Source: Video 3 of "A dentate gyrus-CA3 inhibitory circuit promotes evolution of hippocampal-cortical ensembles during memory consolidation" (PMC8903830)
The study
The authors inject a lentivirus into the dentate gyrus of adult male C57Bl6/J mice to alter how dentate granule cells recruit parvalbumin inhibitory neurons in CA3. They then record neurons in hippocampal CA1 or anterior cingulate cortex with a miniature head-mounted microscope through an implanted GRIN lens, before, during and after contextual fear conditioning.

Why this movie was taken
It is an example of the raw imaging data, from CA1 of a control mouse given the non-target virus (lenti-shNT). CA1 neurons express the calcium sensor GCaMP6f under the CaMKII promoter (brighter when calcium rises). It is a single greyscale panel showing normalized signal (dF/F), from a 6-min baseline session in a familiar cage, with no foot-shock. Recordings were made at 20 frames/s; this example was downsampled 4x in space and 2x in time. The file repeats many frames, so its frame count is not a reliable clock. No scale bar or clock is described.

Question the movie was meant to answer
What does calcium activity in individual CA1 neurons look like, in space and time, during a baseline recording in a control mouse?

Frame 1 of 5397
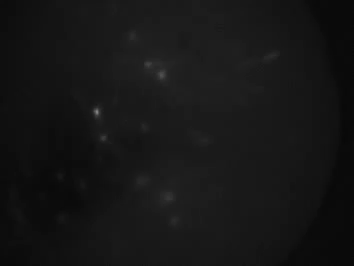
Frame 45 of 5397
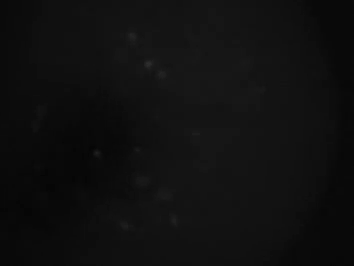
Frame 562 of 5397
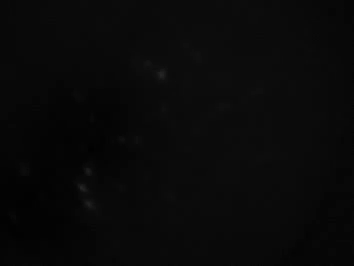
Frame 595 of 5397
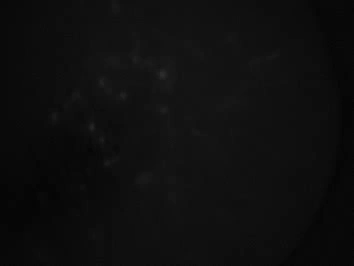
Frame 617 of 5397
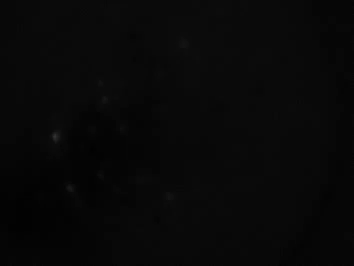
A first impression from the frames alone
Cells are stretched in opposite senses on the two sides of the lens, which suggests the two activity populations lie at different depths. Seen: peripheral cells on the right and at the top point along the line to the lens centre as inferred from the visible rim (frames 1, 1519, 1688, 3375, 4192). Cells at the lower-left edge lie across that line (frames 154, 1288, 4295, 4602, 4755, 5369). The notes put all elongation down to lens smear and do not mention this reversal. Known: off-axis astigmatism separates radial and tangential foci, so the stretch direction changes with which side of best focus a cell is on. Inference: the image plane is tilted through CA1, and the co-active outer set and the turn-taking compact cells sample different sublayers (deep or superficial pyramidal cells, or stratum oriens cells). That would give an anatomical basis for their different dynamics.

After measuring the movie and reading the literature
Cells stretch oppositely across the lens view
In one mouse, cells at the lower left of the lens view are stretched around the lens centre while the few on the right are stretched towards it, a lens effect that probably reflects different distances from best focus and does not separate cells by their activity.

Two tests decide how far this finding goes. The direct test of depth needs beads, a focus series or histology of this mouse, and none is available. The test of a link to activity could be run and came out against it.

What is seen is clear in this one movie. Elongated cells at the lower left lie across the line to the lens centre, 97 of 98, and elongated cells on the right lie along it, 12 of 13. The top has only four. The pattern holds in every quarter of the movie, and synthetic blobs were recovered with a median error of about one degree. On the left, stretch grows with distance from the centre; at 100-125 px the two sides have opposite sign, but from only six right/top cells. The lens centre comes from a partial rim, and a second fit disagreed. Moving the centre far right weakens the right-hand half.

The likely cause is ordinary lens astigmatism. GRIN lenses have separate tangential and sagittal foci off axis, as in PMC10838304. Opposite signs at one radius then suggest that the sparse right-side cells lie on the other side of best focus from the dense left field. This is inference. Some long right-hand shapes may be real processes.

The first reader proposed a tilted image plane and separate layers for the two activity populations. A simple tilt predicts held-out cells worse than a step at all four centres tried. A curved surface competes with the step: each wins by AIC at two of four centres. So depth may differ smoothly along a curved sheet or in two levels.

The activity link fails. Sixteen synchronous cells look different from others at matched radius, 14 of 15, but they sit mainly in the outer territory. Within it, 10 of 14 synchronous and 10 of 13 non-synchronous cells are radial, with no difference at any of four centres. Synchrony itself is not just spilled light, although shared background adds to it. Nothing here assigns cells to deep, superficial or oriens layers.

The reversal did not repeat cleanly in three other movies. In the second CA1 movie, 440 of 450 elongated cells are tangential and none of eight on the right is radial. The paper mentions only 'visually distorted neurons' removed by a filter. Its one footprint map, Fig 3g, has no rim and cannot settle the point. What is left as new is one example of both stretch directions in a single one-photon field, of interest mainly as a caution about depth.

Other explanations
1. Real processes or truly elongated cells on the right, about 15% as main cause. FOR: long streak near frame 2413, axis ratios to 2.3. AGAINST: 12 of 13 point at the rim centre. Not excluded without morphology.
2. Misplaced lens centre, about 10%. FOR: second rim fit, the two sides prefer different centres, and right-hand score falls for far-right centres. At centre (180,130) only 10 of 18 non-synchronous outer cells are radial. AGAINST: radius matches the stated lens; no centre near the lens makes both sides radial.
3. One level, flat layer with symmetric aberration, about 5%. AGAINST: opposite sign at equal radius.
4. Motion smear or compression, under 3%. AGAINST: directions rotate with position, stable in all quarters, synthetic angles recovered.
5. For the synchrony: shared background contributes. Outer mean correlates 0.69 with far-right background; regression drops median pair correlation from 0.52 to 0.35. But it is not only halo: cell-free spots correlate -0.05 with the group, members 0.71.

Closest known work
Nearest: PMC10838304 (opened in passages): GRIN lenses have strong fourth-order astigmatism, quadratic in field position, with tangential, medial and sagittal focal planes. Same: the proposed cause. Left as new: only that one one-photon CA1 recording shows both stretch directions on opposite sides.
PMC12048154 (passages): strong astigmatism and distorted PSFs in lateral field of uncorrected GRIN endoscopes. Differs: two-photon lens correction.
PMC12068630 (passages): cells at the lens edge are distorted and may be excluded. Differs: no direction.
PMC7685710 (passages): tilt of the PSF from field curvature in corrected endoscopes. Differs: bead measurements.
PMC10197144 (passages): miniscope images degrade off axis. Differs: no direction.
PMC5970169 (search opening only): focal plane tilted on purpose to reach several depths.
No paper found in 10 or fewer searches used stretch direction as a depth cue.

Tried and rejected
Synchrony as an independent predictor of stretch: rejected; no difference within the outer territory at 4 of 4 centres (p=0.20-0.54), none in the overlap zone (rho 0.13, p=0.35) or the compact group. The weak whole-field correlation (rho 0.21, p=0.006) and the matched-radius result are confounded with position.
Simple tilt: rejected as the best description; fitted in the left group alone it predicts the wrong sign for all outer cells.
One centre making both sides radial: rejected.
Halo as sole source of synchrony: rejected.
Video 1 as a clean repeat: not accepted. Video 4 rim fit was poor (residual 7.6 px), so its own best tangential centre was used, which favours tangential counts.

